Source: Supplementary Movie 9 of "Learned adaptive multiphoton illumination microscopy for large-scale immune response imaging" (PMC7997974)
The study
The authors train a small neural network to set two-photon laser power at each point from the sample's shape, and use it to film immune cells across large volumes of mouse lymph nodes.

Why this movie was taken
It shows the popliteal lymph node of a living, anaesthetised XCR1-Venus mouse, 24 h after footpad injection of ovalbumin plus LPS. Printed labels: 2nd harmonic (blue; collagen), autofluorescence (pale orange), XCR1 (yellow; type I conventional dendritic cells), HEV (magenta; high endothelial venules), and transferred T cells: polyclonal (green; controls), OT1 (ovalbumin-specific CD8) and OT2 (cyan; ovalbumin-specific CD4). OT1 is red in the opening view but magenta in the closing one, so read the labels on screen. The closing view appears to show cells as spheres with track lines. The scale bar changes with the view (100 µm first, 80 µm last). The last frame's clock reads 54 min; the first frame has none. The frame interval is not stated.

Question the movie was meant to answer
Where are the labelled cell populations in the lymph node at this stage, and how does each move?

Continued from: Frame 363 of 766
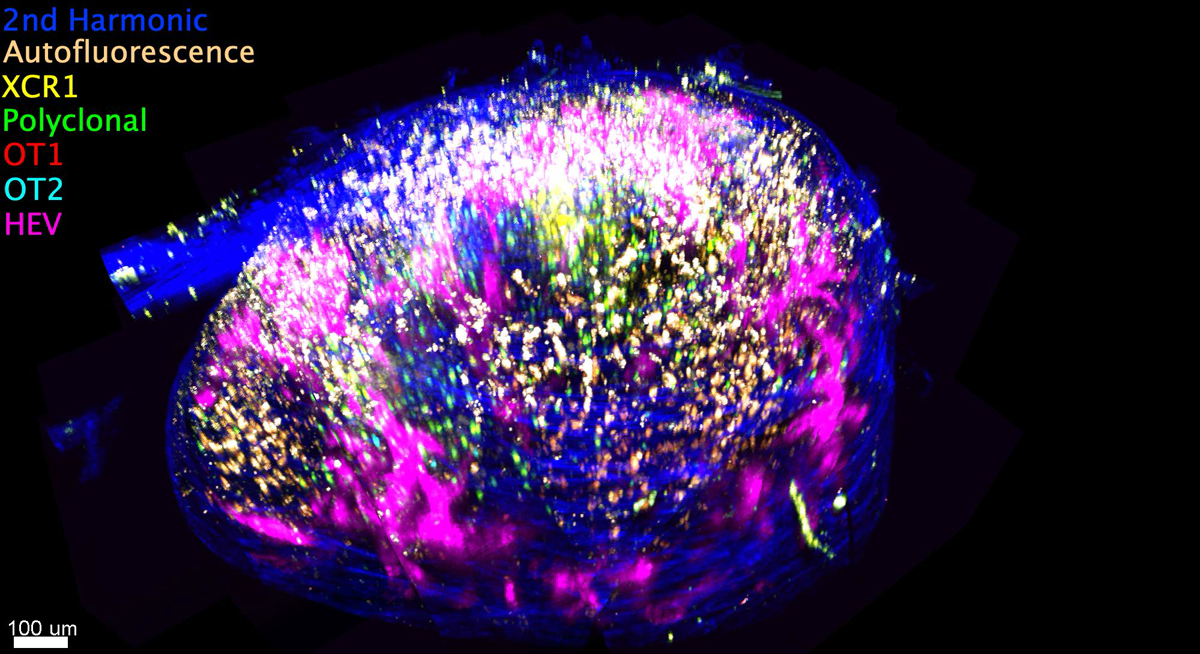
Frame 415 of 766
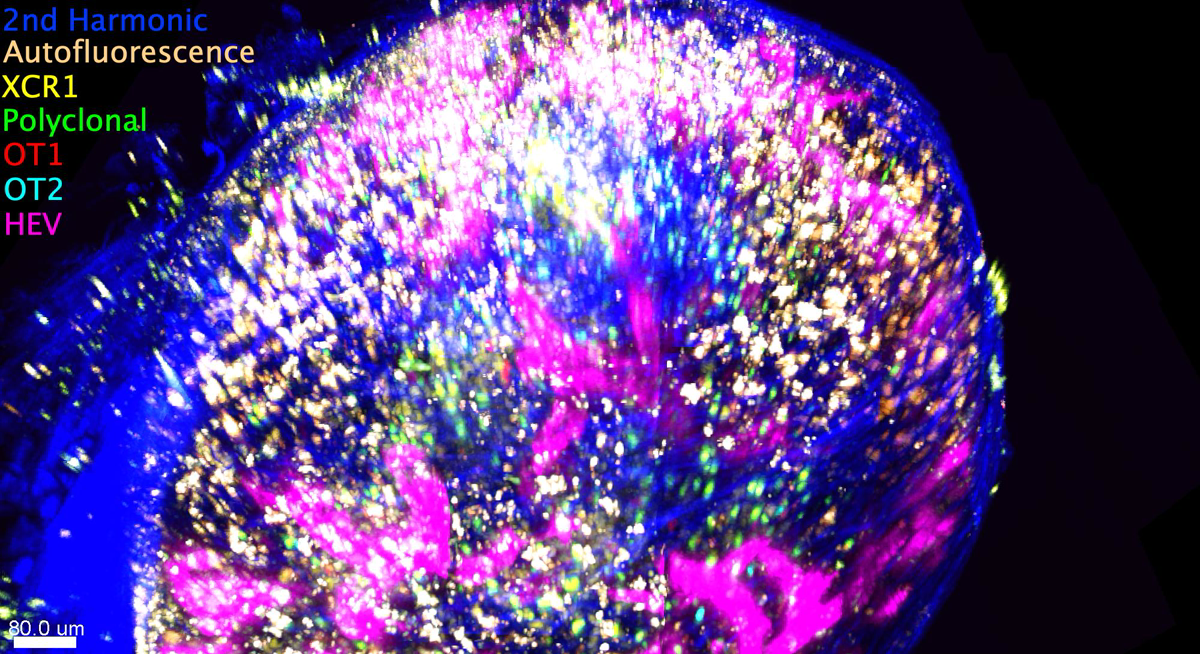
The node shows no migration over this interval, as its tissue turns and enlarges as one body. The new angle does reveal that the T-cell territory is probably a branching corridor rather than one band beside a single trunk. Polyclonal T cells extend below the XCR1 patch in two patches, with slender HEV branches running between them; overlying collagen prevents a reliable call on OT2 cells there. The central autofluorescent island now lies to one side of them, and another bright-cell field occupies the sheet-side flank. HEVs therefore appear to run through the T-cell tissue as well as along its edge, which would shorten the path from blood to dendritic cells, though projection could still mix depths.

Where the dense collagen sheet meets the node, fine bright puncta line the margin, possibly subcapsular macrophages. The bright thread turns onto the outer rim and shortens end-on, confirming a position on or just outside the capsule. OT1 cells remain hard to separate.

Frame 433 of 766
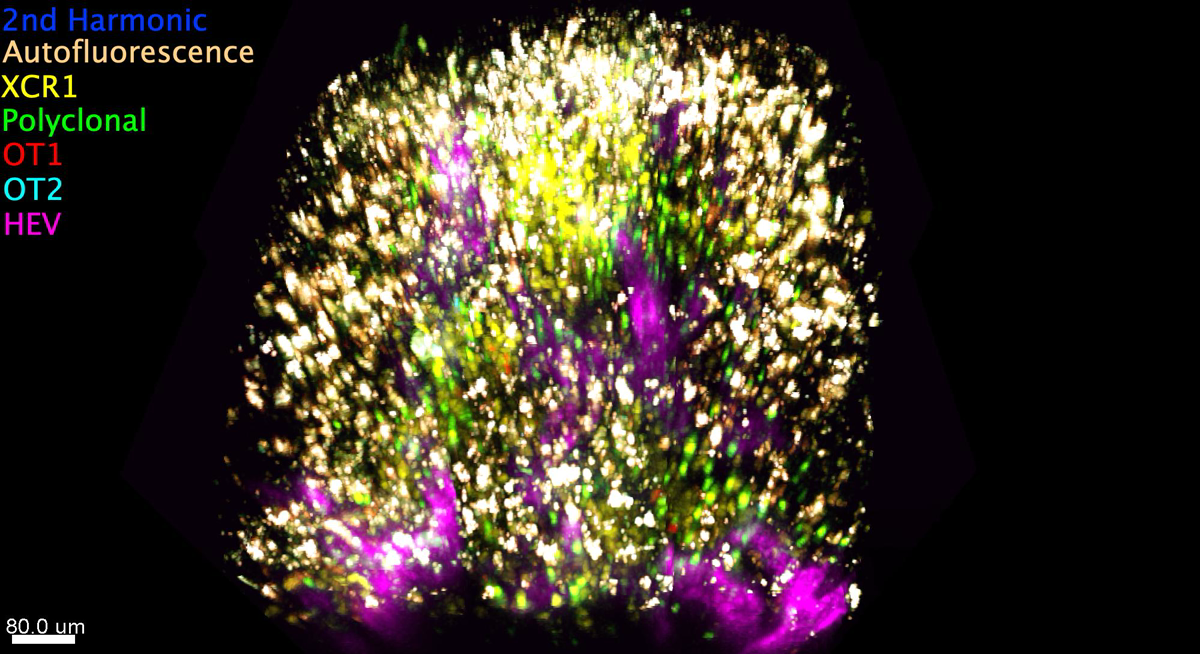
The node's cells show no migration here. Removing the collagen signal instead exposes the T zone beneath it, as a second XCR1+ dendritic cell patch appears below the first, with slender HEV branches beside and between them. Polyclonal T cells mingle with both patches, matching the two dense lobes in the sphere map and supporting a T-zone corridor served by its own entry vessels.

Without the collagen, the haze that could have been OT2 proves to be almost entirely polyclonal signal. Only rare probable OT2 cells remain, one beside a lower HEV. Two probable OT1 cells now stand out between the second patch and an HEV trunk, close to cross-presenting dendritic cells, and another lies below the first patch, though contact is unproven.

The HEVs then dim and the outer rim of the node disappears in one step, between stretches in which nothing else changes. This is a switch to a smaller imaged volume with different display, not vessel or cell loss.

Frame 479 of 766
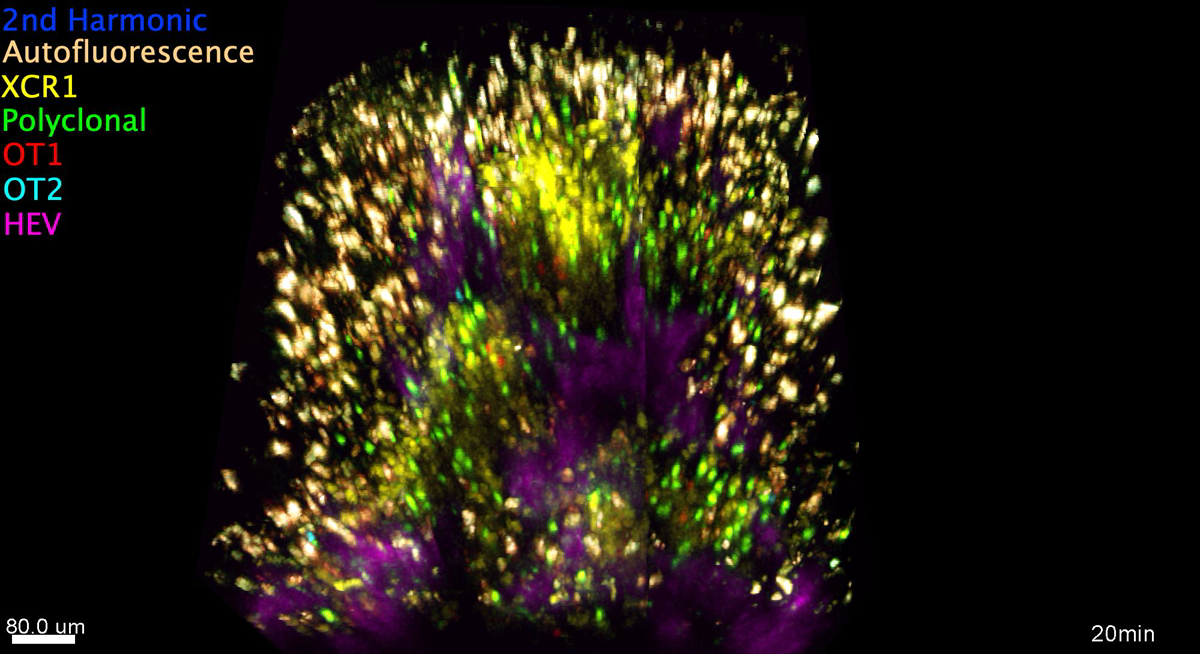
The clock now runs from 0 to 20 min in steps of about 3 min, giving the first real view of behaviour, and the node's architecture holds while its T cells shift. XCR1+ dendritic cells keep the same broad territories, whereas the fine pattern of polyclonal T cells changes between time points, as expected of T cells crawling among more settled dendritic cells. They are too crowded to follow each one in this view.

In contrast, probable OT1 cells remain beside the second XCR1 patch throughout, moving little more than a cell length or two. A probable OT2 cell at this patch's upper edge also stays near its HEV. Such confinement could reflect antigen-dependent contacts, but cells replacing one another, or pausing without antigen, remain possible.

Before the clock starts, autofluorescent cells lying in front of the T zone are removed from view, uncovering a third XCR1+ area and a broad HEV plexus. Once time runs, HEV signal falls by nearly half by 20 min while the vessel outlines persist. This later dimming is separate from the earlier change of view and probably reflects label or illumination rather than vessel loss.

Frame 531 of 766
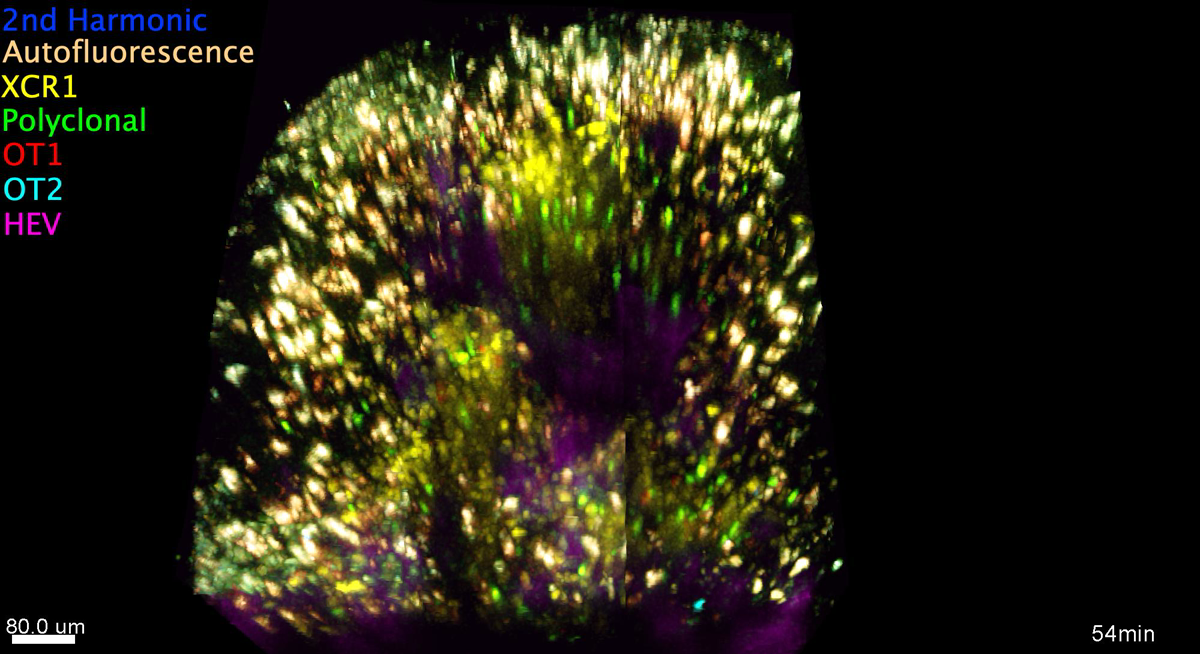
The T zone keeps its layout to 54 min while polyclonal T cells keep rearranging among XCR1+ dendritic cells, whose two main patches hold their places. Probable OT1 cells still appear within the second patch at every sampled time. This makes a chance pause less likely and fits prolonged, antigen-dependent scanning or contact, although replacement by other OT1 cells remains possible. The probable OT2 cell at that patch's upper edge stays near its HEV until 43 min, then shifts roughly 25 µm along the patch edge by 49 min while dimming, and is no longer clear after that. Another OT2 cell is conspicuous near the lower HEVs from 43 min, but a weaker signal appears at the same spot around 23 to 28 min. It therefore more likely sat there, moving in and out of detection, than arrived.

Polyclonal signal falls by more than half over the hour and HEVs fade to about a third of their starting signal, while a fine, hazy layer spreads over the node's shoulder and lower flank. The node may have drifted sideways, bringing capsule-side tissue into the imaged volume, and bleaching could weaken deeper signals. The apparent loss is therefore not good evidence of T-cell exit or vessel closure.

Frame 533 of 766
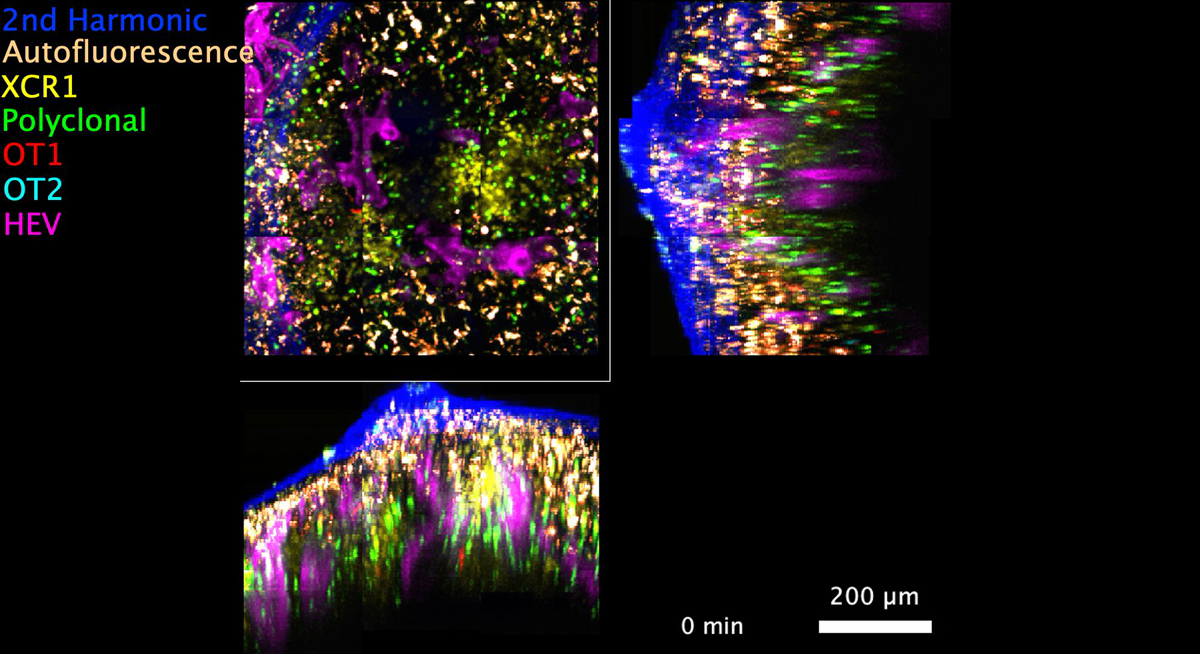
The node has not moved backward or changed state, because the clock has returned to 0 min; viewing the same tissue face-on and in depth now reveals its layering. Beneath the collagen capsule lies a dense layer of autofluorescent cells, and most polyclonal T cells and HEVs sit deeper. Bright XCR1+ dendritic cells start near the base of that layer and overlap the T cells, which helps settle the patch's depth: a paracortical position below the capsule-side cells, rather than against the capsule or in the deep core.

Face-on, polyclonal T cells are compact and intermingle with the XCR1+ patch, while an HEV with an open, ring-like lumen borders it. Irregular, sometimes branched autofluorescent cells, probably macrophages, dominate beyond that vessel. Cells stretch only along depth, confirming optical blur rather than polarised crawling. A few probable OT1 cells lie among the deeper T cells, one beside an HEV, but their motility is not yet testable here. The fading of everything at greatest depth probably reflects lost signal, not empty tissue.

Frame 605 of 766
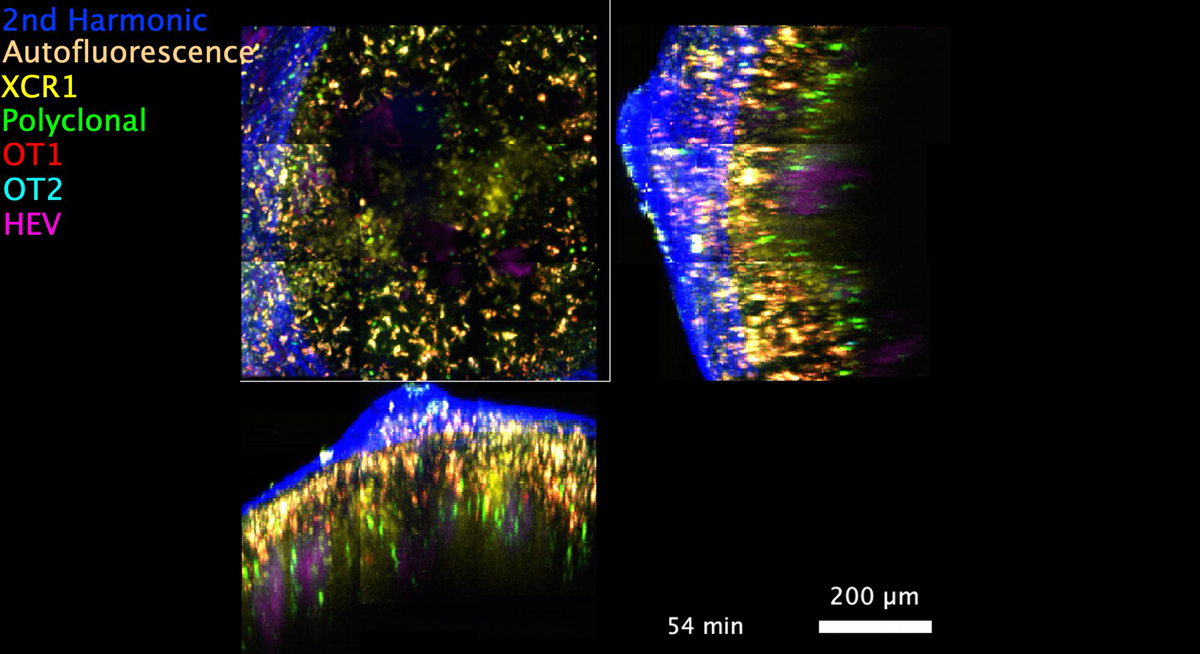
The node keeps its layered architecture through 54 min: the capsule's contour, the two XCR1+ dendritic cell patches and the ring-like HEV all hold their places. Many irregular, branched autofluorescent cells also stay in recognisable positions, as expected of sessile macrophages. Polyclonal T cells instead change their fine arrangement around the dendritic cells at each 3 min step, consistent with continued crawling, although in one thin plane cells also pass in and out of view, so individuals cannot be followed reliably. Probable OT1 cells among the deeper T cells are visible early but unclear by the end, so their confinement cannot be tested in this view.

HEV signal drops fastest in the first 9 min, by about a third around the ring-like vessel, then keeps fading to roughly a quarter of its start at nearly unchanged positions, which favours photobleaching or label loss over vessel closure. T-cell signal also fades, most of all in the deeper tissue, so detection is probably worsening rather than T cells leaving. The capsule does not rise measurably, which argues against swelling; sideways drift, corrected by alignment, remains plausible.

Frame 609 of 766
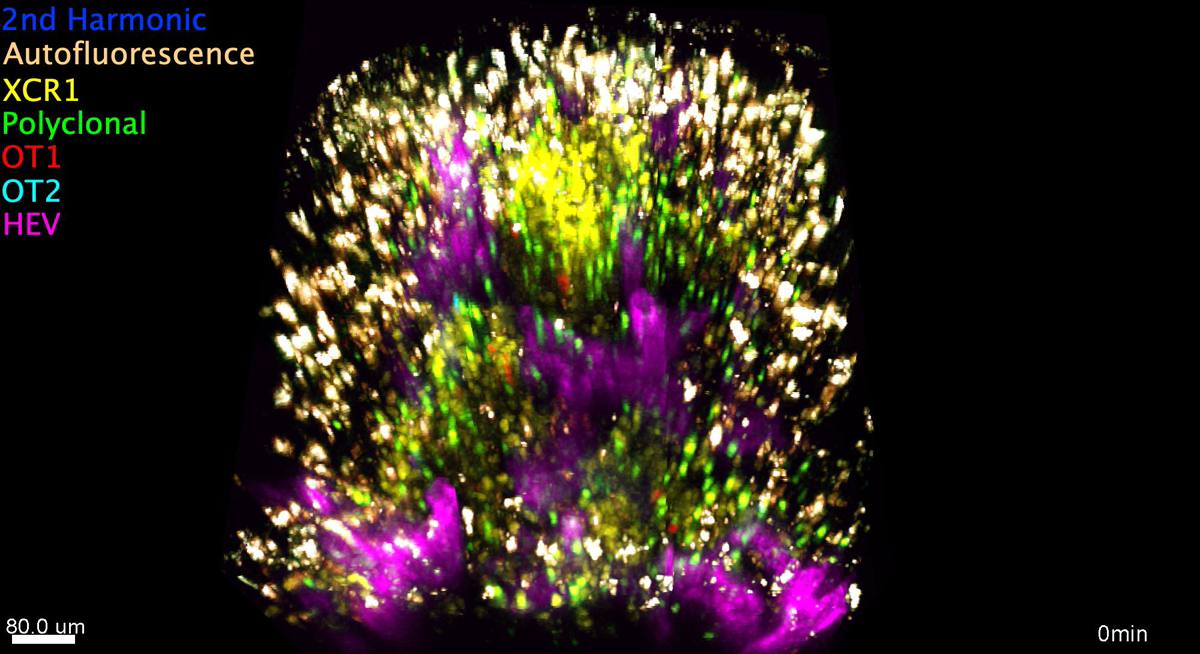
The node has not recovered or reversed: the clock is back at 0 min, and a closer view without visible collagen shows the starting arrangement, so no motility can be read yet. The T zone appears as a core of XCR1+ dendritic cells and polyclonal T cells, broken up by HEVs and largely rimmed by autofluorescent cells. Polyclonal cells fringe the brightest XCR1+ patch, although its strong signal could hide others within it. Broad HEVs run beside this patch and between it and two dimmer ones, placing likely entry vessels within a short crawl of dendritic cells.

Probable OT1 cells occupy several sites: one just below the brightest patch, a few within the second, and one or two near the lower third. My earlier focus on the second patch was therefore too narrow. A probable OT2 cell sits at the second patch's upper edge beside an HEV. Contact remains unproven for all of them. Strong HEV signal at this time point again fits later label fading rather than vessel closure.

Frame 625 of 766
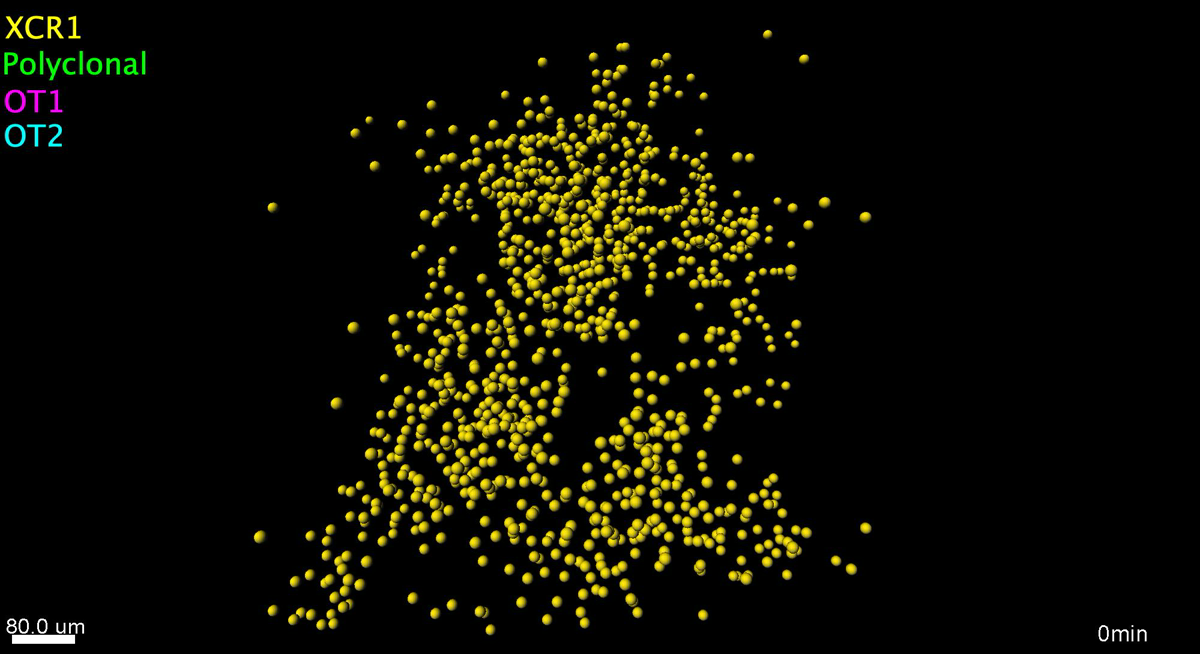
The XCR1+ dendritic cells form at least three linked territories at 0 min, and the clearings between them largely match where HEVs ran in the preceding tissue view. One clearing lies beside the upper territory and a larger one separates all three, so these dendritic cells seem to pack the T-zone cords around the vessels, probably leaving newly entered T cells only a short crawl away. The fit is looser near the lower HEVs, where some cells overlap the vessels in projection.

The second and third territories hold many cells despite their dim signal, so brightness alone underestimated them; greater depth or weaker Venus expression could explain this. The outer flank rich in autofluorescent cells has few mapped cells, again arguing against wholesale miscounting. A side extension of the upper territory is less certain, because autofluorescent cells overlap it. T cells are not drawn yet, so neither contacts nor motility can be judged.

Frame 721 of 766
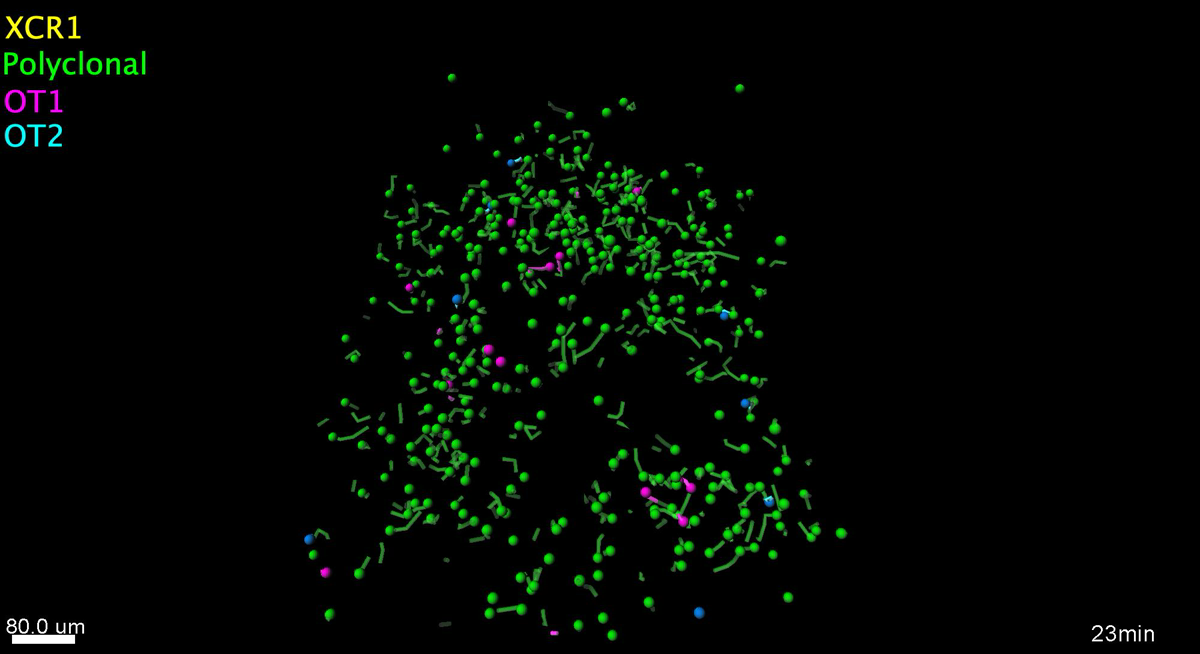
The T zone now shows individual behaviour: over 23 min, sampled about every 3 min, polyclonal T cells move in many directions with no shared flow, consistent with the random-walk scanning known in lymph nodes (PMC4865483). Their tracks are short and kinked, but each shows only about the last 11 min, so track length is not total travel. In projection, a typical polyclonal step is about 7 µm, against roughly 4 µm for OT1 and OT2 cells. After about 11 min, about half of OT1 and OT2 positions are still held within 12 µm, against under a third of polyclonal ones after allowing for chance overlap. The cells largely occupy the same three XCR1+ territories seen in the previous view, and the large clearing, where HEVs run, stays sparsely occupied.

An OT1 pair at the second territory's margin barely moves from 0 to 23 min, and a trio in the third shifts only locally, which fits antigen-dependent arrest and makes replacement less likely. Another OT1 track spans about 45 µm at 11 min, but it bridges three time points with no cell drawn and may join two cells; the cell at its end then hardly moves. Dendritic cells are hidden, so contact remains unproven, and a sphere without a track may be newly detected rather than still.

